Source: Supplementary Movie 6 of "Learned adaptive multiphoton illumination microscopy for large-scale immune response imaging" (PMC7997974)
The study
The authors set two-photon laser power point by point from the sample's shape, and use this to film immune cells in the surgically exposed popliteal lymph node of anaesthetised mice.

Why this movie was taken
It illustrates the image-processing step. Large volumes are built from tiled Z-stacks (4 µm between planes), and breathing, tissue movement and focus drift can shift planes, stacks and time points. The same timelapse of a 3D volume is shown twice: left, labelled "Raw data"; right, labelled "After registration" (motion correction, registration and stitching). Scale bars 100 µm. The frame interval, the immunisation condition and the colour key are not stated for this movie. In other movies of the paper, yellow is XCR1-Venus dendritic cells and green is GFP lymphocytes; some experiments also label transferred T cells with dyes and high endothelial venules with a Meca-79 antibody. Which label is magenta or white here is unsure.

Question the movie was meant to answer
How do the positions of cells and tiles behave over time in the raw and the processed versions of the same recording?

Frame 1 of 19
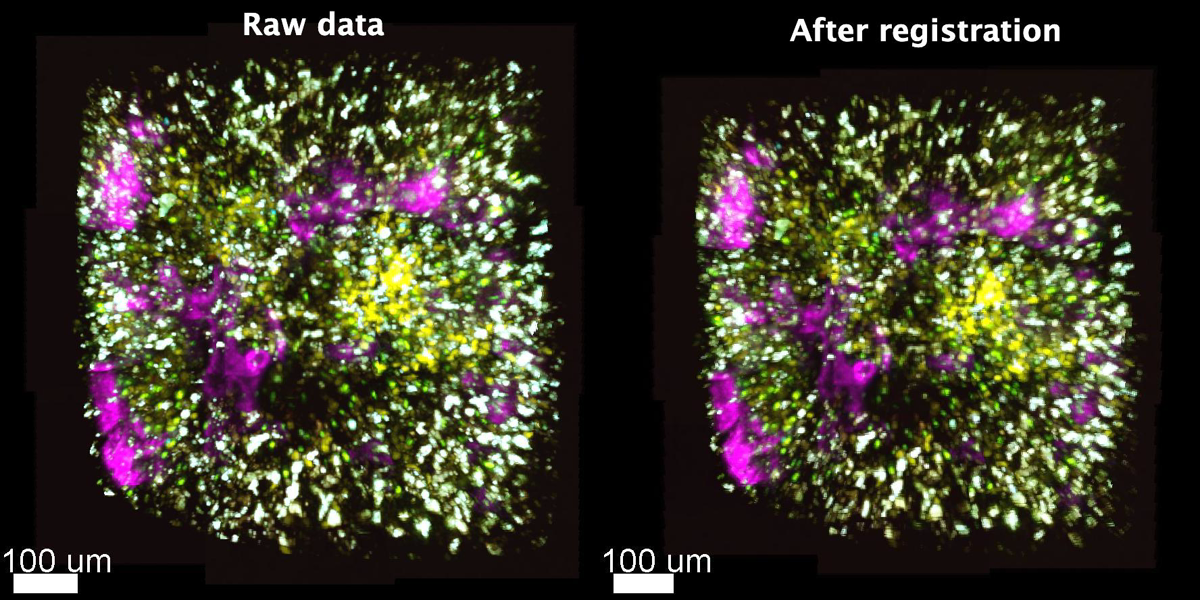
The popliteal lymph node is a crowded meeting place. Lymphocytes normally enter from blood across high endothelial venules, then crawl along the stromal network and scan dendritic cells for antigen. XCR1 marks the cross-presenting dendritic cells, which prime CD8 T cells especially well. Because the node sits in a living, breathing mouse, each cell's apparent movement combines its own crawling with displacement of the whole organ. The recording asks whether registration can separate the two.

At this starting point the node is densely populated. Presumed XCR1-Venus dendritic cells gather in a cluster roughly 100 µm across, with others scattered around it, and small, presumably GFP-expressing lymphocytes are interspersed among them, close enough for contacts that a still cannot prove. A very abundant population, bright in several channels, crowds the outer parts of the volume; these may be dye-labelled transferred cells or autofluorescent macrophages. Broad, branching structures, one with a ring-like profile, suggest venules labelled by Meca-79, though the label is unconfirmed. A cell-poor region beside them could be a compartment lacking labelled cells, or tissue where signal is weak.

Both versions show the same tissue architecture. Motility and drift cannot be judged yet; the large, vessel-like structures should serve as landmarks for tissue movement.

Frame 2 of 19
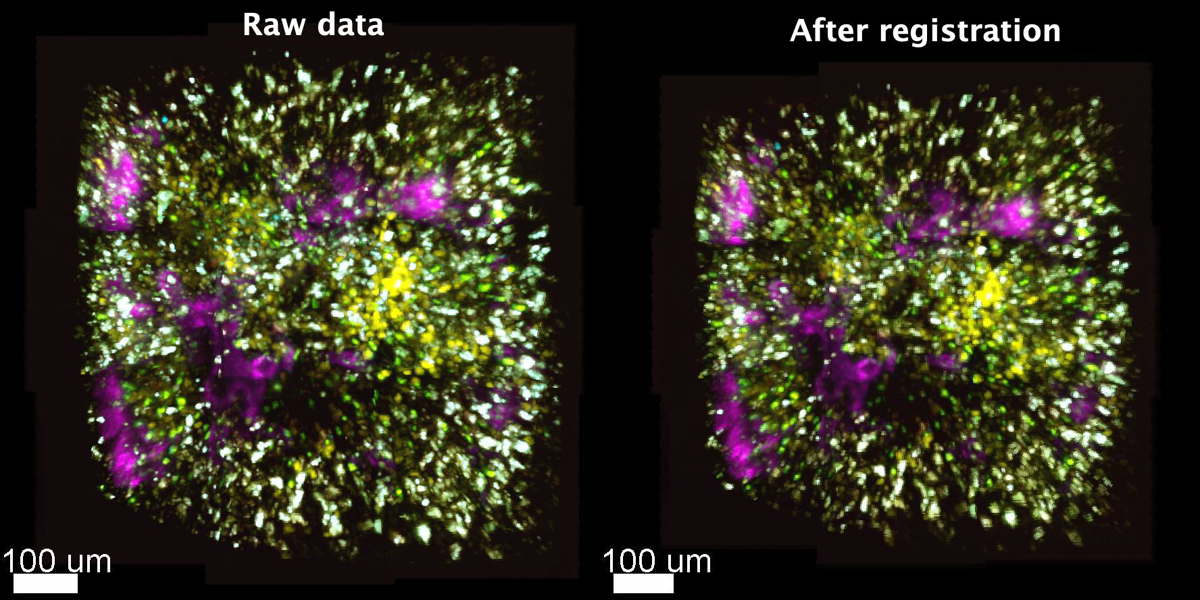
Over this interval the node's architecture holds, and most of its cells keep their places within it. The branching, presumed venules keep their layout, including the ring-like profile, which fits a vessel wall around a lumen. The presumed XCR1 dendritic-cell cluster also stays put relative to them, as expected of sedentary cells. Once tissue movement is removed, about 70% of pale multichannel and XCR1 cells lie within a few micrometres of their earlier positions, against about half of the GFP lymphocytes. Lymph-node T cells can average over 10 µm per minute (PMC4865483), so crawling may explain the unmatched lymphocytes, but dimming also loses matches and the frame interval is unknown.

In the raw version the ring-bearing vessel and the dendritic-cell cluster shift the same way by roughly 10-15 µm, while one outer corner hardly moves. A vessel and sedentary cells would not migrate together, so the tissue was probably displaced, unequally between tiles. Registration cancels most of this. The venule label also dims, by nearly half in its outer segments, against about a quarter for the pale cells beside it. Weaker excitation plus bleaching of the label is likelier than vessel loss.

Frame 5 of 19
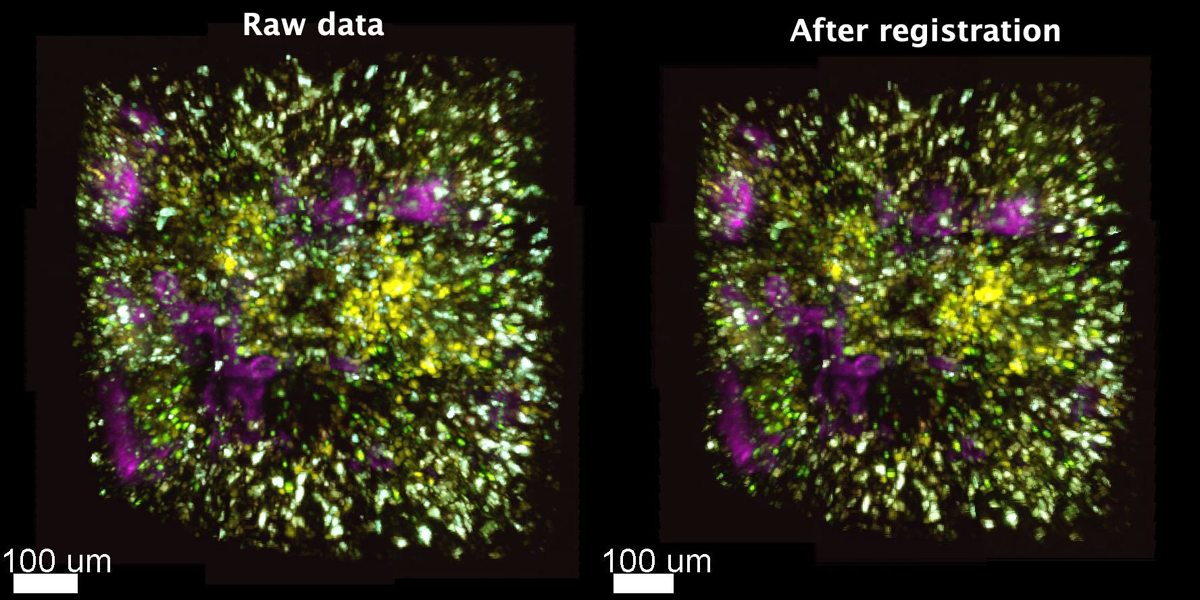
The node's fixed scaffold persists, and much of the crowd around it stays in place too. In the raw version the ring-bearing vessel and the main XCR1 dendritic-cell cluster move together, a few micrometres back, then about 11-13 µm forward, ending roughly 5-8 µm beyond where they began. A step shared by a vessel and sedentary cells supports tissue movement over migration. The registered vessel stays closely aligned. A straight step across the raw vessel is probably a tile boundary, not a break in its wall.

One large pale cell, about 40 µm long and separate from the crowd, keeps its place in the tissue but bends and puts out an arm sideways, in both versions. It is too big for a resting lymphocyte and may be a macrophage or dendritic cell probing locally. Across the volume, about two thirds of the pale, XCR1 and GFP cells can still be matched within a few micrometres at the end of the interval, so the node is not reshuffled.

Near the centre, many multichannel cells become less prominent, leaving the dendritic cells easier to see. The lower vessel segments also dim in both versions. A change in sampled depth or illumination, or bleaching, is likelier than cell or vessel loss.

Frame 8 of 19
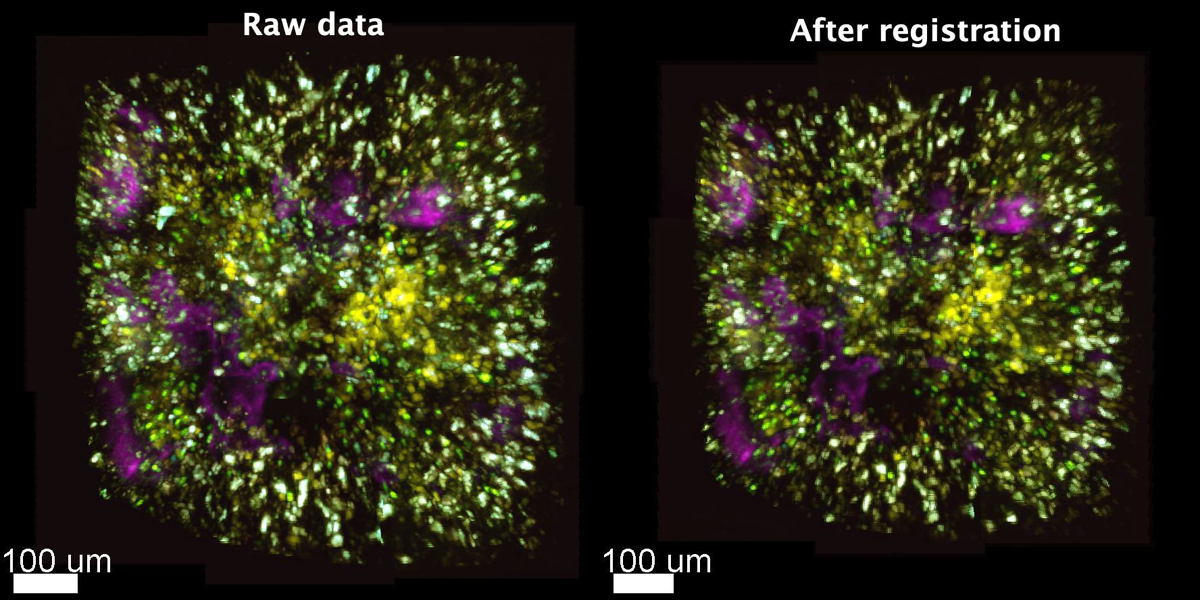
The node tissue lurches in one direction here, without its cells changing their organisation. In the raw version the XCR1 dendritic-cell cluster, the ring-bearing vessel and elongated cells far below them first creep back by up to 6 µm, then jump forward together by roughly 13-20 µm in the last step, overshooting where they began. The jump is graded, reaching 20-30 µm in the tissue beyond the cluster but only about 6 µm or less at the outer lower venule and the large pale cell. Sedentary and supposedly mobile cells would not crawl in step, so uneven settling or strain of the exposed node is likelier, perhaps caught at different moments by different tiles, with breathing adding to it. The registered vessel and cluster stay within a few micrometres.

GFP lymphocytes still gather beside the lower venule. Across the whole volume about two thirds of GFP cells can be matched within a few micrometres, but too few beside the venule to judge crawling there. Multichannel cells beside the dendritic cluster brighten briefly and then fade along with the rest of the volume, so illumination or depth is likelier than cells arriving and leaving. The cell-poor area beside the vessel now has a straight raw edge, so its outline is partly set by tile joins.

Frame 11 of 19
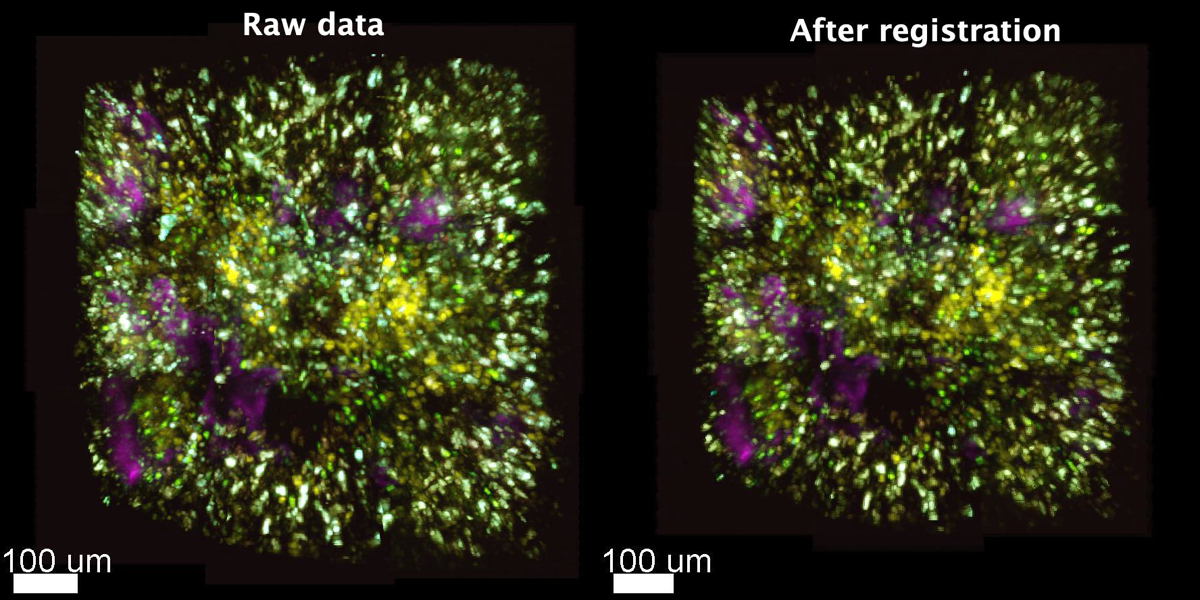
The node tissue is carried further the same way while its plan holds. In the raw version the upper presumed venule and the XCR1 dendritic-cell cluster advance slightly, slip back 5-8 µm, then shift roughly 15-20 µm at the last step, ending about 15 µm further along. The ring-bearing and outer lower venules move about 8-11 µm in that last step. Movement shared by vessels and sedentary cells points to settling or elastic strain of the tissue, and the unequal amounts suggest local deformation or tile offset on top of a bulk shift. Registration keeps these landmarks within a few micrometres.

One side of the dendritic cluster fades, leaving the bright core standing out, as pale multichannel cells become more prominent around it. The fading persists after registration, so lateral motion does not explain it. Dendritic cells could have left, but none can be followed out. The upper venule also dims, and a haze stops at a straight tile border, so altered depth or illumination is likelier. The cell-poor area persists in both versions.

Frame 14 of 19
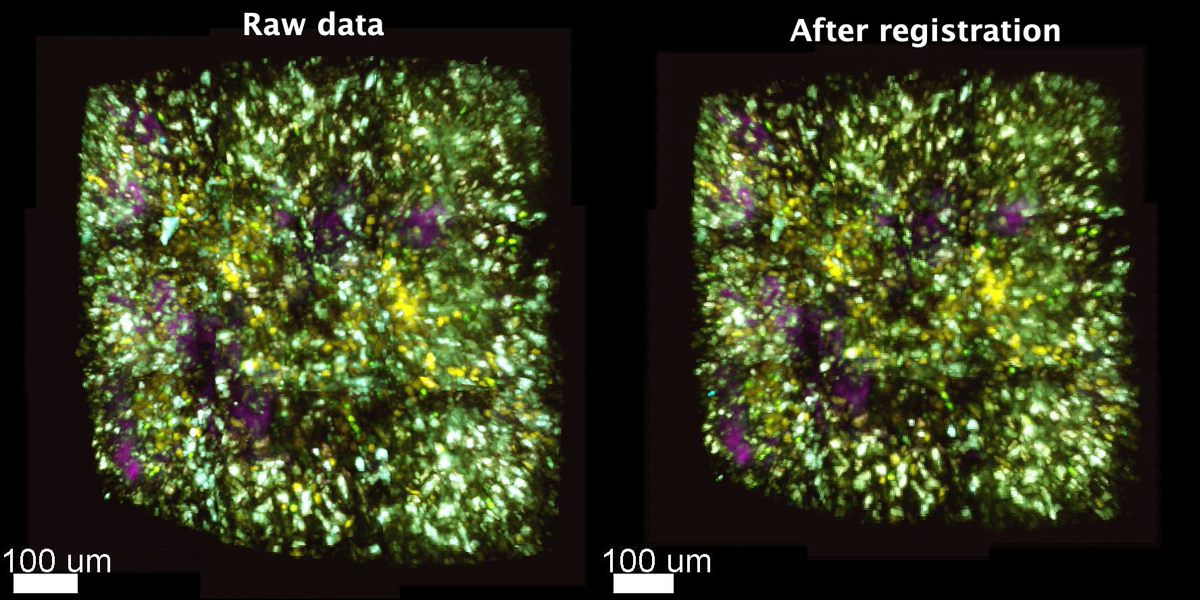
The node appears to be sampled differently here, rather than refilled with cells. In the last step, pale multichannel cells and a diffuse glow brighten across the whole lower row of tiles by roughly 60-75%, most strikingly in the quadrant opposite the venules, while the neighbouring lower venule dims and looks partly covered. The rest of the node changes by about 20% or less. Crawling cells could hardly flood so large an area in one step, and another pale band stops at a straight tile join, so altered focus depth or excitation power is likelier. Because the brightening survives registration, aligning positions does not remove it.

The cell-poor area now shows dim cells, beside a short line of GFP lymphocytes that already lay at its edge. Its emptiness was therefore at least partly a matter of sampling.

Earlier in the interval, the raw dendritic-cell cluster, the upper venule and the tissue below slip back together by about 6-14 µm, then step forward by 13-17 µm. The lower corner returns to its start, while the cluster and upper venule end roughly 6-11 µm further along, which fits elastic strain on top of slow drift. The cluster's core stays in place as one flank fades further, while the large pale cell holds its post.

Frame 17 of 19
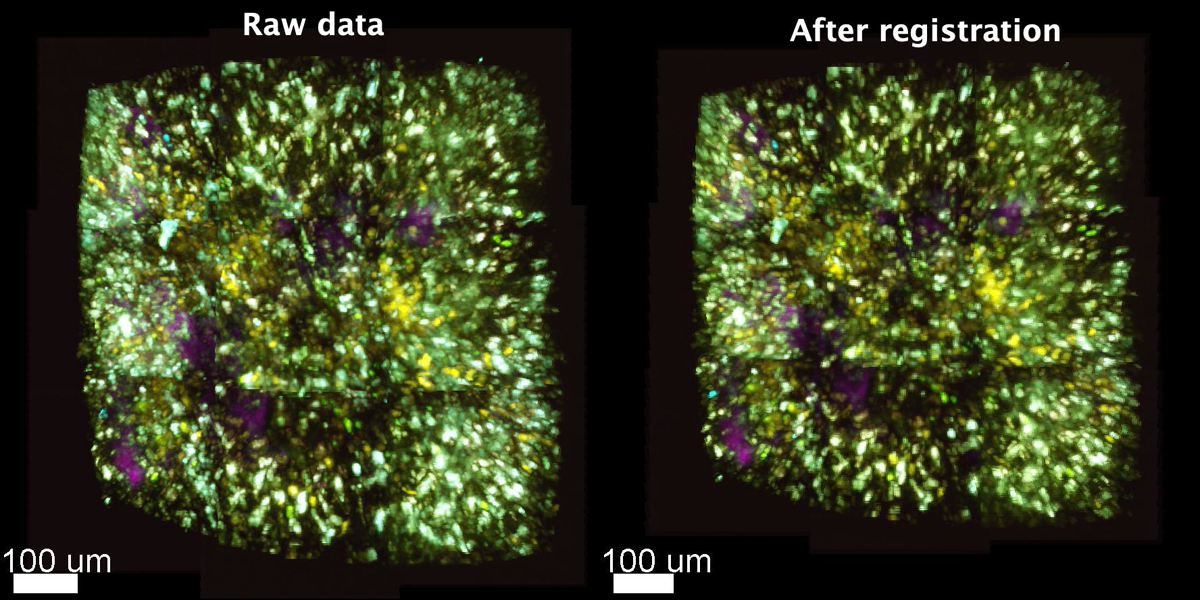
The node tissue shifts once, unevenly, and then settles, while its cells largely keep their places. In the raw version the tissue above the lower venules jumps about 15-24 µm in the first step and stays there. The outer lower venule moves about 13 µm and partly returns, while the XCR1 dendritic-cell core hardly moves. Such unequal shifts between neighbouring regions suggest local strain or tile offset. Registration keeps the landmarks within a few micrometres, and about three quarters or more of pale, XCR1 and GFP cells can be matched across the interval.

The large pale cell stays anchored and keeps almost the same outline, a broad head on a stalk about 45 µm long in all, so active probing is not evident here. The short line of GFP lymphocytes loosens, but its two brightest cells remain neighbours. A row of pale cells beside the upper venule persists, perhaps held along a vessel or stromal strand.

Haze covers the venule branch beside the densest pale cells and stops at a straight join. The registered volume also keeps a sharp join below its centre, so matching positions has not matched sampling or brightness.

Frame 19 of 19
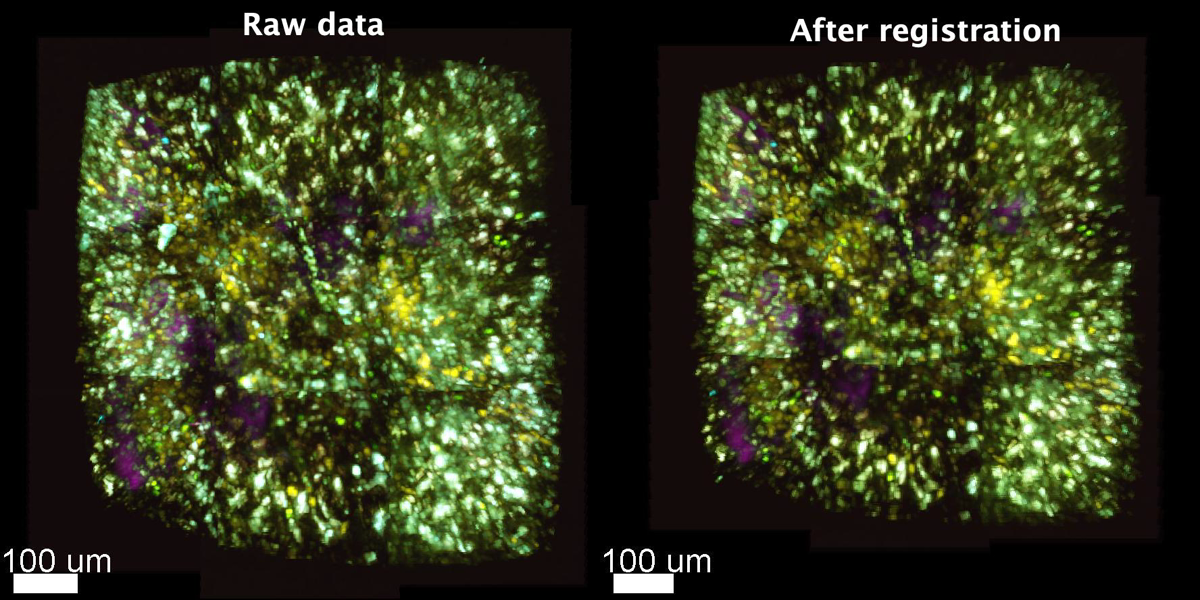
The node ends with its tissue plan intact, flexing locally rather than moving as a whole. In the raw version the XCR1 dendritic-cell core and the bright patch beside it shift together by about 5-8 µm and come back, while the ring-bearing presumed venule and a pair of bright cells far below barely move. The outer lower venule instead steps about 15 µm in the last frame. Sedentary cells and vessels would hardly crawl in this pattern, so local strain or displacement of single tiles is likelier. Registration holds the core nearly still.

The row of pale cells beside the upper venule remains a bead-like chain about 100 µm long. Its persistence strengthens the idea that a vessel or stromal strand holds them, though the strand itself is unseen. The large pale cell stays anchored with its shape unchanged.

The lower quadrant dims by about a fifth, then brightens again by more than a quarter up to a straight join, while haze thins slightly over the venule branch. Such a reversal fits changing depth or excitation better than cell traffic. Registration steadies positions, but intensity still cannot be read as cell number.

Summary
A lymph node lets mobile lymphocytes search for antigen among comparatively settled dendritic cells. They normally enter from blood across high endothelial venules. Times are frame numbers because the interval is not given. The labels are not confirmed here, but the colour key of a companion movie (Supplementary Movie 9) calls similar vessels high endothelial venules and similar pale cells autofluorescence.

From frame 1, presumed venules and a main XCR1 dendritic-cell cluster form a lasting scaffold. Most cells around them also keep their places from one frame to the next once tissue movement is removed. About 70-94% of pale cells, 67-89% of XCR1 cells and 52-83% of GFP cells can be matched within a few micrometres. The lower GFP share is compatible with crawling, which remains unproven.

The raw tissue drifts one way, mainly in steps of about 10-20 µm (frames 2, 4, 8, 11 and 13) with smaller slips back. Breathing alone should not add up like this, so slow settling of the exposed node or drift of the field is likelier, with strain and tile offsets added.

The venule label fades almost throughout, probably largely by bleaching because cells do not fade in parallel. Pale cells and haze brighten across the whole lower tile row at frame 14. Straight borders point to changed sampling or excitation rather than cell influx.

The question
The movie answers it for positions. In the raw version every region drifts the same way between frames 1 and 19, by about 50-55 µm at the upper venule and dendritic-cell cluster and about 40 µm at the outer lower venule. Individual steps differ between tiles; at frame 8 the cluster jumps about 20 µm and the outer lower venule about 6 µm. After registration, tissue in all regions, including the outer lower venule, stays within about 5 µm between neighbouring frames and between frames 5 and 19. The outer lower venule can seem to move because its label fades unevenly along its length.

Many cells can therefore be matched between registered frames, although no tracks are shown. Straight tile joins and brightness steps remain in both versions (frames 14 and 19), so registration improves positions more than brightness. Correction between depth planes cannot be judged here.

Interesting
1. Pale cells form a bead-like chain about 100 µm long beside the upper venule, recognisable in part from frame 8 and clearest from frame 17. They could be lined up in a capillary or along a stromal strand. The chain is fairly certain, its cause is not. Intravascular dextran with a stromal reporter, filmed faster, would distinguish flow from crawling.

2. One large pale cell stays anchored from frame 1 to 19. It bends by frame 5 but barely changes over frames 14-19, and the raw and registered versions disagree about its arm at frame 8, so some shape change may come from plane shifts or stitching. It may be a macrophage or dendritic cell. I am confident of its persistence but not of its identity or probing. CD169, F4/80 and CD11c staining, with 3D shape tracking, would test this.

3. The main XCR1 cluster keeps its core, and a smaller focus nearby also persists, while one flank of the main cluster loses about half its signal between frames 7 and 19 and the core only about a fifth. Stable foci could be niches for priming CD8 T cells. Persistence is fairly certain, but true contraction is doubtful because sampling changes. Depth-matched, constant-power imaging with a stable reference label, photoconverted dendritic cells and labelled antigen-specific T cells would test both retention and contacts.

